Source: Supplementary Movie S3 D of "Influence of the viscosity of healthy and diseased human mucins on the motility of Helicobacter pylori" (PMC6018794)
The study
The authors measure the microrheology of purified gastric mucin solutions and use tracking of individual bacteria to examine the motility of H. pylori in them. They compare strain J99 wild type with a mutant lacking two adhesins, in human mucins, porcine gastric mucin (PGM) and culture broth.

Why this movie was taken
It is the sample video of the mutant J99ΔbabAΔsabA, which lacks the adhesins BabA and SabA that bind sugar structures on mucins, in PGM (15 mg/ml in the motility experiments). It is a single phase contrast view, with no fluorescent marker, through a 40x objective, focused midway between slide and coverslip at room temperature. The methods give 33 frames per second; the printed clock runs from 0.03 to 8.40 s. Printed scale bar 15 µm. The incubation time and pH of this particular clip are not stated.

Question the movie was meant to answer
Do the mutant bacteria move in this mucin solution, and if so, what are their speeds, paths and changes of direction like?

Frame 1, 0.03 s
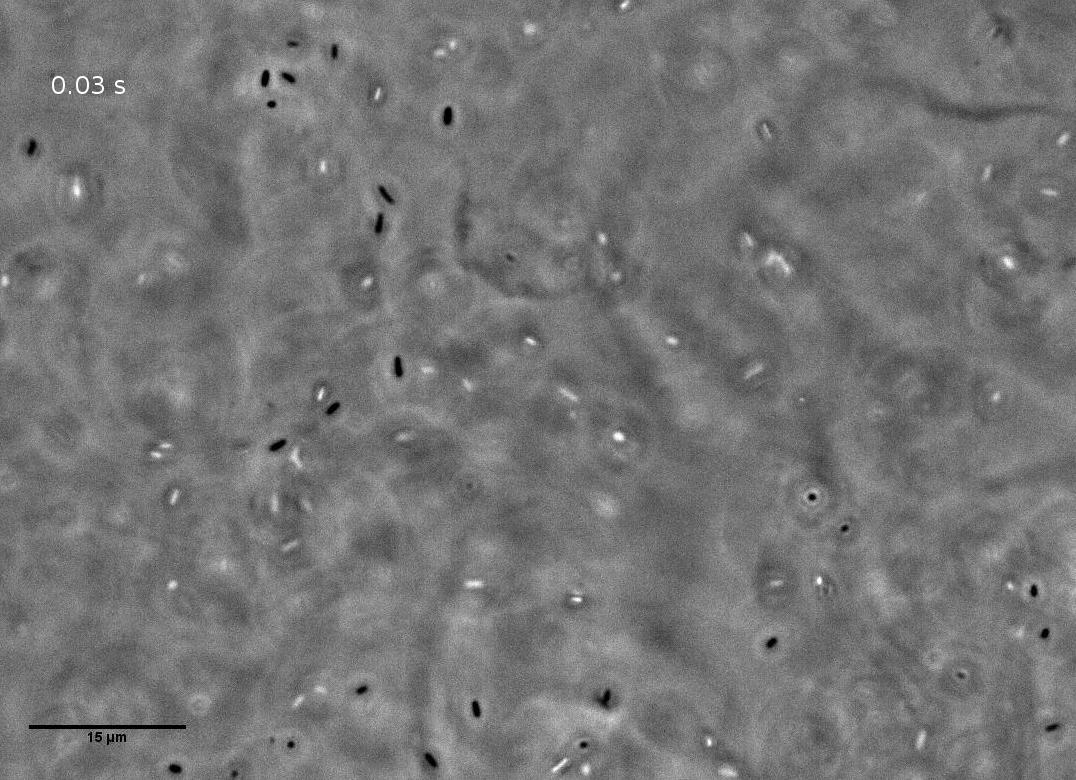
The system is a suspension of Helicobacter pylori in porcine gastric mucin, a stand-in for the mucus these bacteria must cross to reach the stomach lining. From other work, each cell is a helical or curved rod pushed by a bundle of sheathed flagella at one pole; rotary motors turn the bundle, and reversing them backs the cell up, giving runs broken by reversals. The mucin glycoproteins resist this as a viscous, sometimes gel-like medium: PGM gels in acid, and the bacterium's urease can raise pH and loosen it. Wild-type cells can also be held by BabA, which binds Lewis b-type sugars, and SabA, which binds sialylated ones. This mutant lacks both, so its swimming should mainly reflect flagellar thrust against the medium's resistance, without those two tethers.

At the start, several dozen cells lie dispersed through the mucin, mostly singly with a few loose groups. The rods are about 2 µm long and share no common axis, so nothing suggests alignment by flow; dot-like ones are probably seen end-on. Dark and bright cells probably differ in depth rather than physiology. Faint strands and bands suggest uneven mucin. Flagella are not resolved, and one frame cannot separate swimmers from trapped cells.

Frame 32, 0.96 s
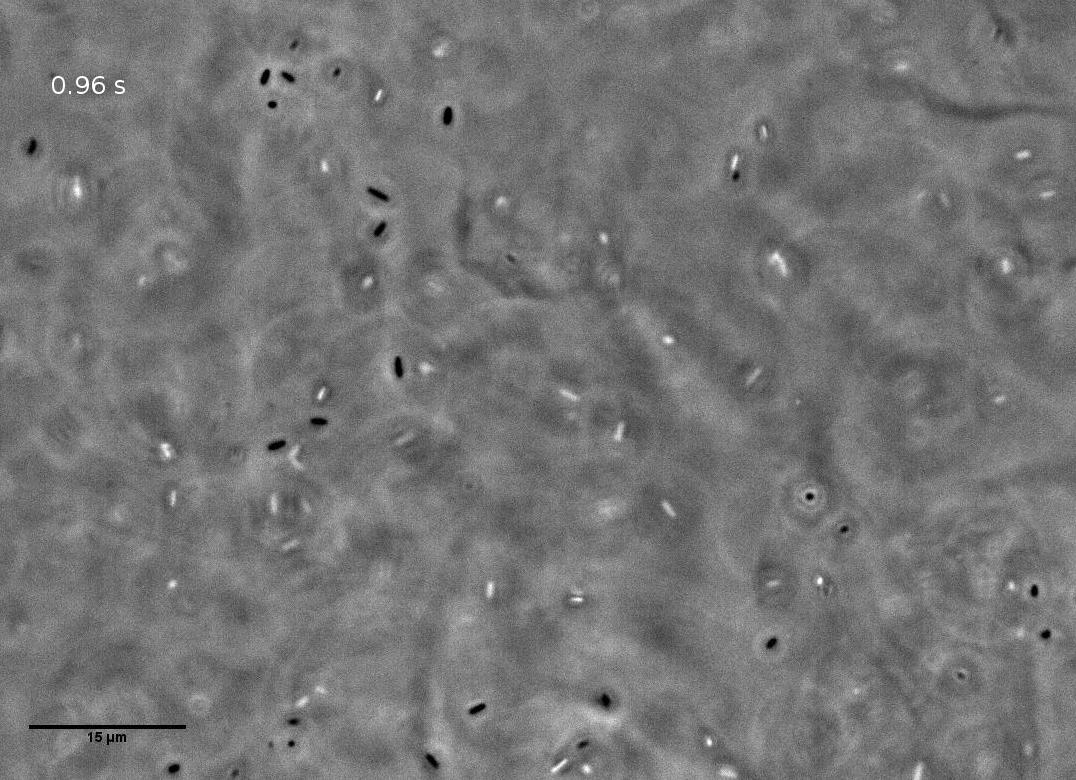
Part of this population is swimming under its own power, so the mucin is fluid enough, at least locally, for flagellar thrust to carry cells through. Over 0.93 s one mutant follows a curved path of about 15 µm through the middle of the field, averaging 16 µm/s. A second crosses toward the centre from the right at about 20 µm/s, while a third near the lower left makes a smoother run at about 8 µm/s. They head different ways past stationary neighbours and unmoved strands, which rules out bulk flow. A fourth, at upper right, swims about 5 µm up and to the left at 12 µm/s, stops at about 0.7 s, then heads back down and to the right at about 25 µm/s without turning its body around. This is probably a reversal of its motors, and the two directions differ in speed, as in other work where H. pylori is about 1.5 times faster with its flagella trailing (PMC7834020).

Many other cells hold position without BabA or SabA, so mesh confinement, other surface contacts or inactive motors may be responsible. Several rods stay nearly in place but turn by up to about 90°, including one near the bottom edge. That is probably flagellar torque on a hindered or stalled body, though Brownian rotation may contribute.

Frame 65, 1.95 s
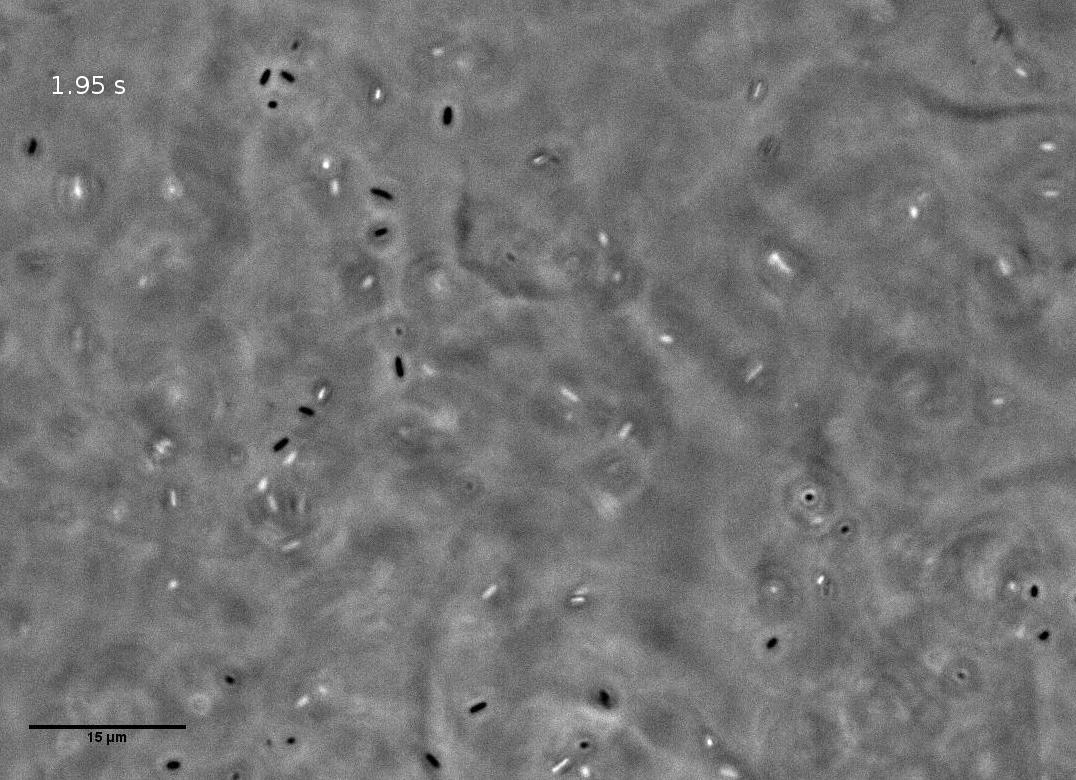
Sustained runs and reversals now appear side by side. The fastest mutant here makes one long, continuous run, so its flagella keep pushing without a visible stop. From the upper right it swings down, then left, then up toward the middle, turning through roughly 100° over about 20 µm at a steady 20-22 µm/s. Steady curvature probably reflects asymmetric thrust or body shape, though uneven mucin could steer it too.

The mutant that had curved through the middle does the opposite. It runs up for another 6 µm at about 18 µm/s, stops at about 1.3 s, then backs down and to the right for 4 µm at only about 7 µm/s, its body tilting but not turning around. That is probably a motor reversal with a slow backward phase.

Another cell, below the centre, runs about 6 µm, halts, swings to a new angle and fades in place, which could be a motor pause or an obstruction. A slower cell at lower left covers about 7 µm. Many cells still hold station. One dark rod left of centre tips steeply and returns near its original angle while drifting under 2 µm, consistent with a hindered body under fluctuating torque or Brownian rotation.

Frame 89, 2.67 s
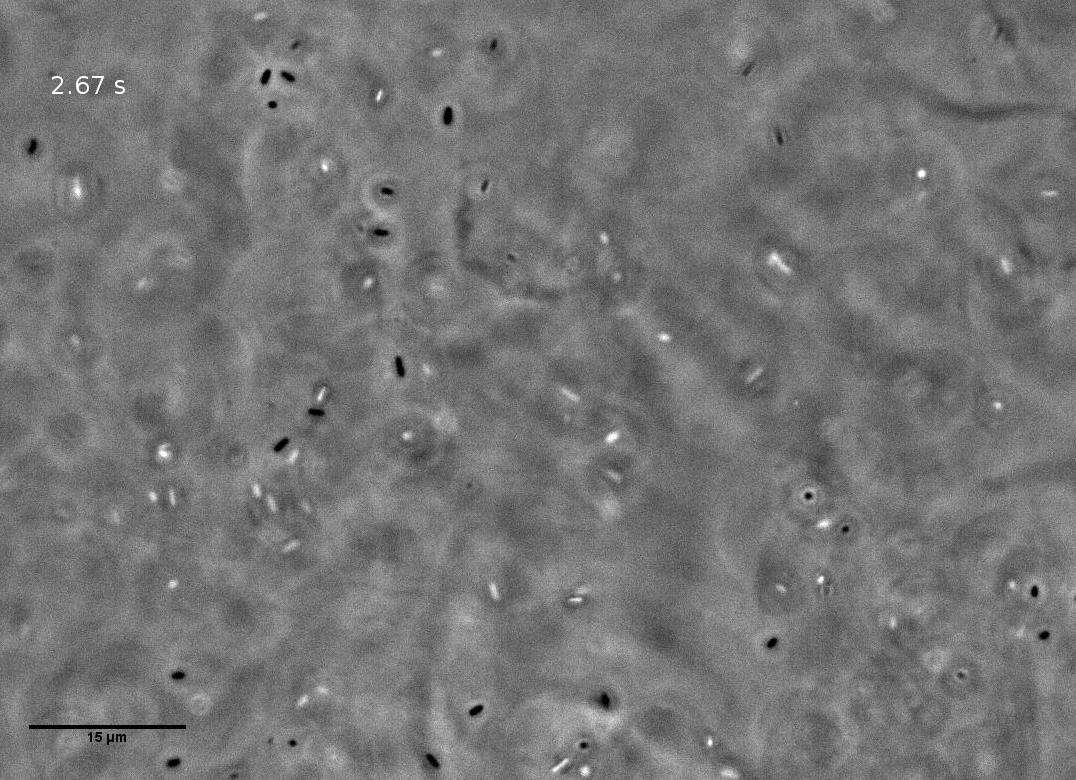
Two mutants that nearly overlap at the start part company and show contrasting swimming. One, probably the long fast runner, curves left and then up, covering about 12 µm at roughly 18 µm/s, so its motors sustain thrust without a visible stop. The other, probably the cell that had been backing to the right, now heads left and down at about 24 µm/s, which would be another motor switch; the overlap leaves some doubt. It halts beside the upper end of the dark strand, then shifts about 1 µm back while its body swings steeply. A bright cell swims down onto it at about 17 µm/s just as it swings, so a nudge from that neighbour or contact with denser mucin could explain this turn as well as a reversal could. Another cell at upper right advances about 4 µm, then retreats about 2 µm at a new angle, a further possible reversal.

The lower-left swimmer continues smoothly at about 7 µm/s, so its slower pace persists across intervals. Most cells remain in place. The rod below centre pivots without much travel, and the dark rod above centre-left foreshortens, probably tilting in depth while its movement stays hindered.

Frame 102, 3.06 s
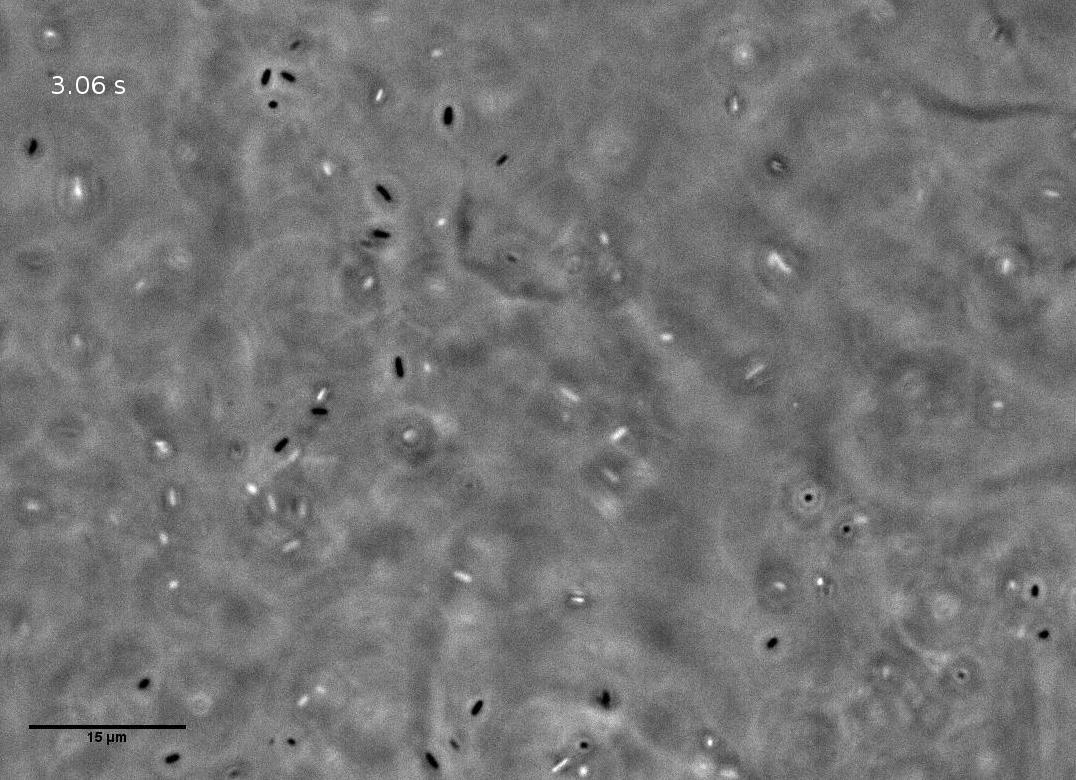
Several mutants now switch between hindered and swimming states, so holding station is not always permanent. The rod below centre, which had been pivoting, lines up with its path and covers about 3.5 µm up and to the left, mostly in a short burst near 15 µm/s. Its motors were probably working all along and its body came free, though a motor pause would look similar. At upper right another cell does the opposite: it runs down about 3 µm in 0.2 s, then stops, swings and foreshortens.

The rod beside the dark strand keeps withdrawing up and to the right at about 7 µm/s, which favours reversal over mere deflection. However, the bright cell that met it now heads left and down at about 13 µm/s, and since they touched, the two could have been confused. A dark rod left of centre advances about 1 µm along its own axis, then retraces most of it, another possible reversal.

The lower-left swimmer continues steadily at about 8 µm/s.

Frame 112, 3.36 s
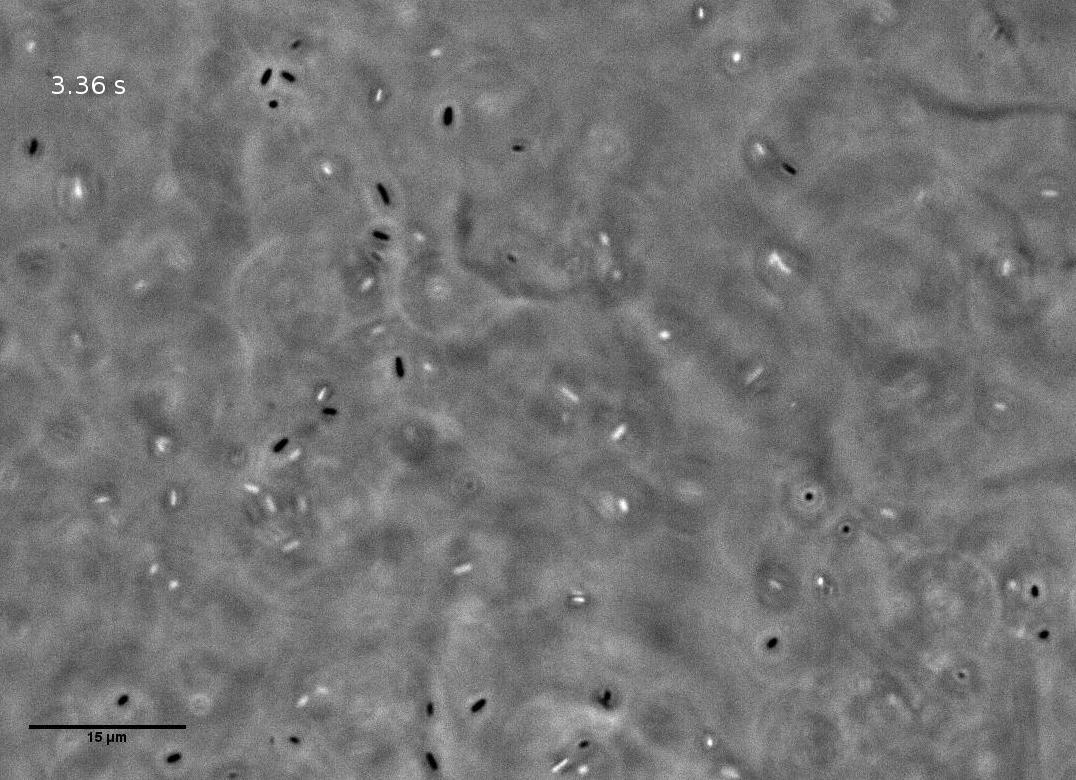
Stop-and-go swimming continues, and halts can be brief. At upper right one mutant runs about 5 µm down and to the right, averaging roughly 16 µm/s, then slows to about 10 µm/s beside a foreshortened cell. In the last 0.06 s that neighbour swings into the focal plane as a full rod and shifts about 1 µm away. Its flagella probably drove this, though disturbance from the arriving cell could have helped free it.

Near the bottom edge another rod turns nearly upright and covers about 4 µm at 14 µm/s. The rod leaving the dark strand keeps going up and to the right at about 6 µm/s while turning, so its withdrawal is sustained propulsion rather than a recoil; the identity doubt remains. The bright cell it had met keeps running left and down at about 12 µm/s until about 3.3 s, then starts back upward, probably a reversal.

A dark rod left of centre sits still, then slides about 1 µm along its axis, suggesting intermittent thrust or release. The lower-left swimmer holds 8-9 µm/s.

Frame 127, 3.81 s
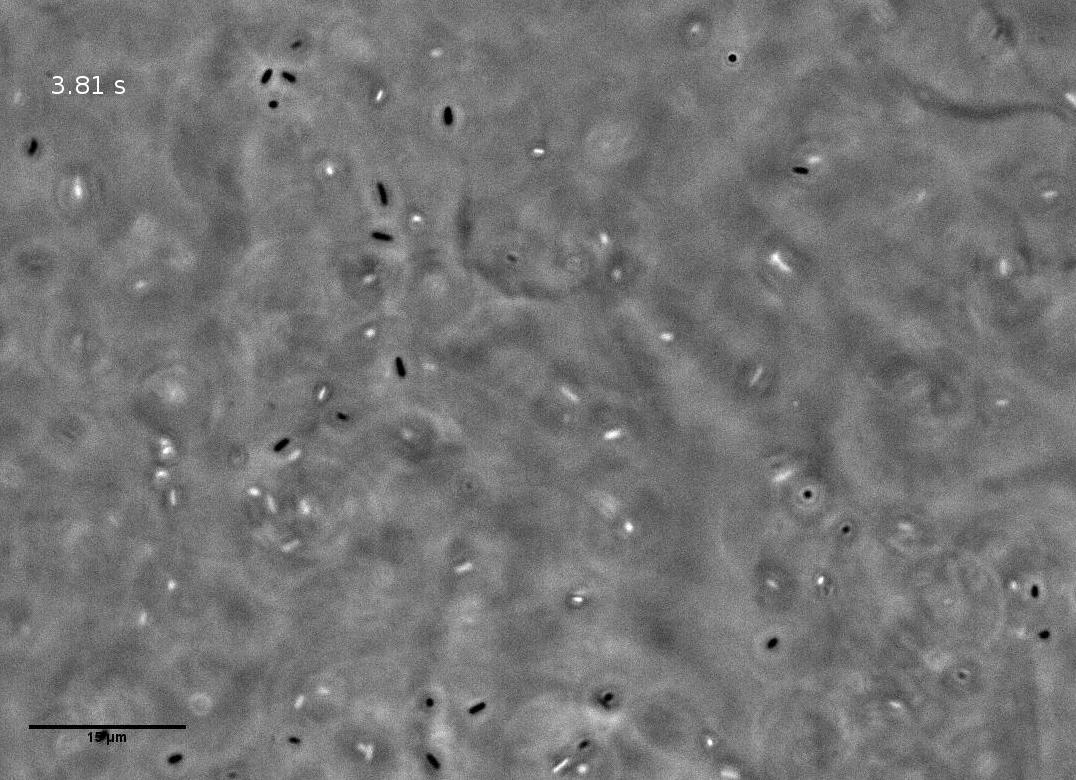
One mutant now gives an especially clear reversal. At upper right, the freed neighbour runs about 3.5 µm to the right, pauses for about 0.1 s, then backs up about 2 µm along its own axis at 11 µm/s without turning its body around. This fits a switch in motor rotation better than a collision and deflection. The cell beside it stays nearly still for 0.2 s, then passes it in the opposite direction at about 17 µm/s, so they are not being carried together, although close contact could have influenced the timing.

The bright cell left of the strand also keeps up its retreat, moving up about 2.5 µm at only 7 µm/s, half its earlier forward pace. Another mutant rises into focus right of centre, covering about 9 µm at 20 µm/s. The rod leaving the strand slows to about 4 µm/s, while a lower-left cell, probably the steady swimmer, holds about 9 µm/s.

A cell near the top switches from bright to dark almost in place, supporting depth rather than physiology as the cause of that contrast difference. Many others remain hindered.

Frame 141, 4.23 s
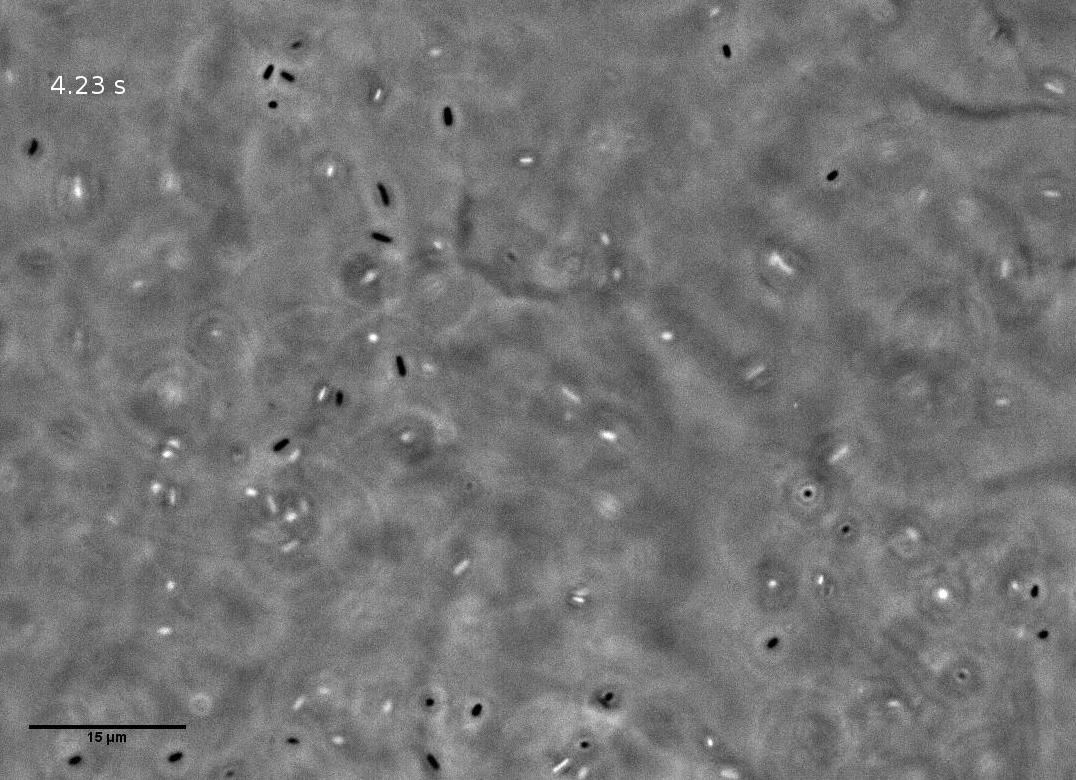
Reversals here can follow fast swimming, so they are not confined to hindered cells. The rod at upper right that had just backed up runs about 4.5 µm to the right at roughly 20 µm/s, then within about 0.1 s turns back and retraces about 1.5 µm at about 7 µm/s before nearly stopping and foreshortening. Its body does not turn around, which fits another switch in motor rotation. A brighter, defocused cell keeps pace beside it on the way out but swims straight on at about 16 µm/s when the rod turns back, so the reversal is not imposed by the neighbour.

Left of the strand, the bright cell that had been creeping upward turns back down at about 12 µm/s, a second reversal, and halts near the foot of the strand. Right of centre, another mutant swims about 6 µm, slowing from about 16 to 7 µm/s. Below centre, one cell spreads into rings and disappears while another at lower right sharpens nearly in place, so some swimming is in depth and planar speeds underestimate it.

A dark rod left of centre stays put, then pivots upright and jumps over 1 µm, probably released. A lower-left cell, probably the steady swimmer, continues at 7-8 µm/s.

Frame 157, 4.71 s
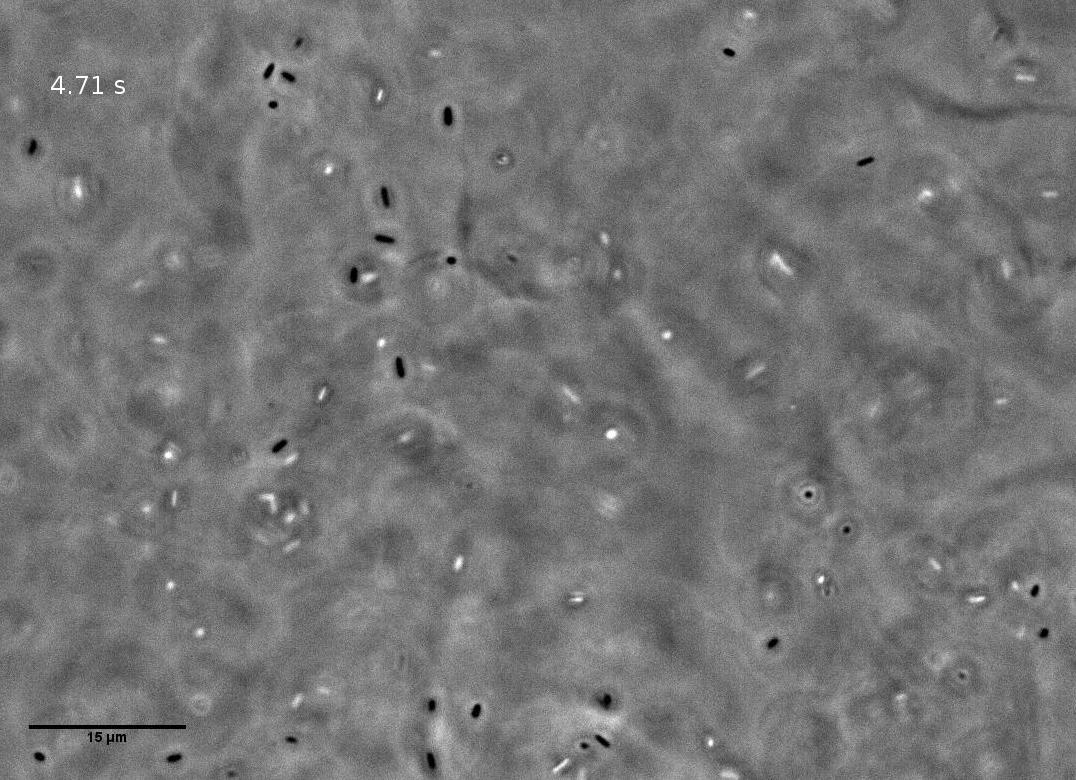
Release from a hindered position can now be followed into a full run. The dark rod left of centre, the one that had just pivoted and jumped, swims almost straight up for about 12 µm at roughly 25 µm/s, stopping at the end. This is the fastest long run so far, so its flagella were capable of strong thrust and its earlier stillness probably reflected confinement or a motor pause rather than failed motors.

The reversing rod at upper right edges back about 1 µm, then returns for about 4 µm at roughly 24 µm/s and stops for 0.15 s, swinging its axis. Repeated motor switching remains the likeliest cause, with an obstacle possible at the stop.

Another mutant enters from the bottom edge at about 20 µm/s. Right of centre, a swimmer accelerates from about 8 to 15 µm/s while fading out of focus. A lower-left cell, probably the steady swimmer, continues at about 7 µm/s. Many neighbours still hold position.

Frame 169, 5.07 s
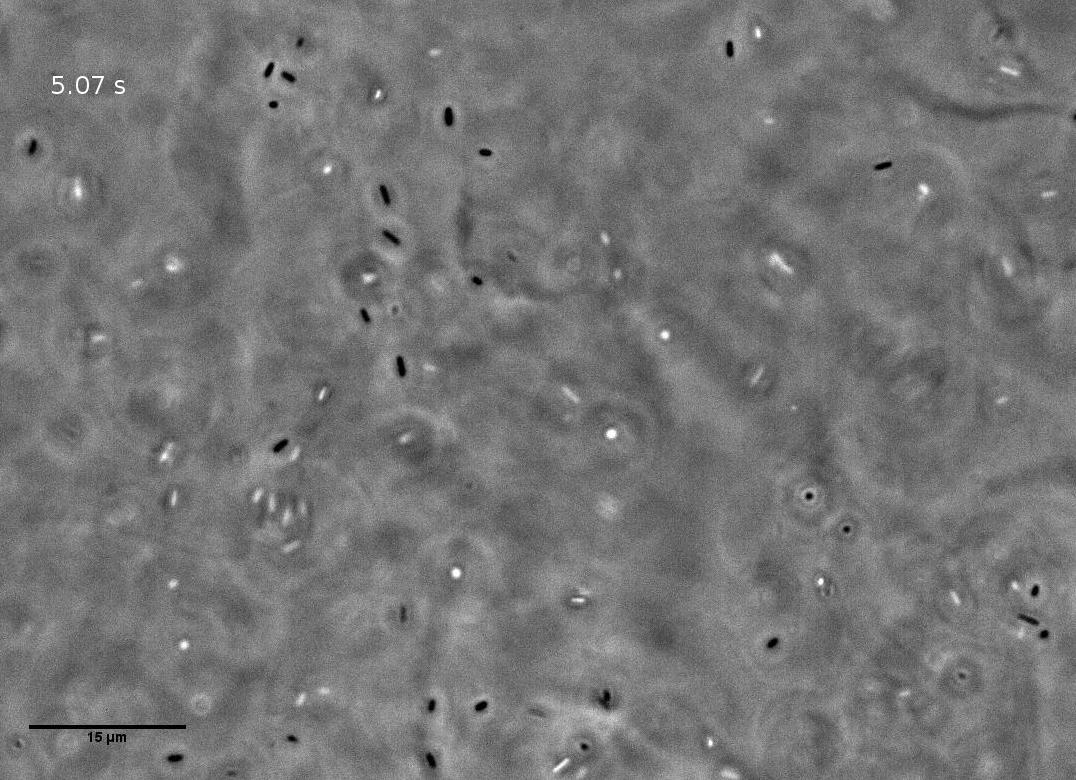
A second mutant now repeats the fast-run, slow-retreat pattern. The dark rod left of centre, which had just run upward at about 25 µm/s, stops at about 4.7 s and backs down for over 3 µm at about 11 µm/s, its body tilting slightly but not turning around. At upper right, the repeated reverser backs up about 2 µm at 10-12 µm/s, then within about 0.1 s changes direction and runs back about 4 µm at about 25 µm/s. It only tilts modestly, and the nearest bright cell stays put, so the switching looks intrinsic. Backing is the slower phase in both, perhaps because thrust or drag differs when the flagella lead.

At the foot of the dark strand, a dot-like cell barely moves for 0.2 s, then tips into the plane and accelerates to about 14 µm/s, probably freeing itself. At the bottom, a swimmer covers 7 µm at about 19 µm/s while fading from focus. One at lower right turns from bright to dark during a run at 15 µm/s, so depth changes accompany swimming. The lower-left cell continues at about 7 µm/s. Near the top, a rod pivots steeply without travelling, so it remains hindered or stalled.

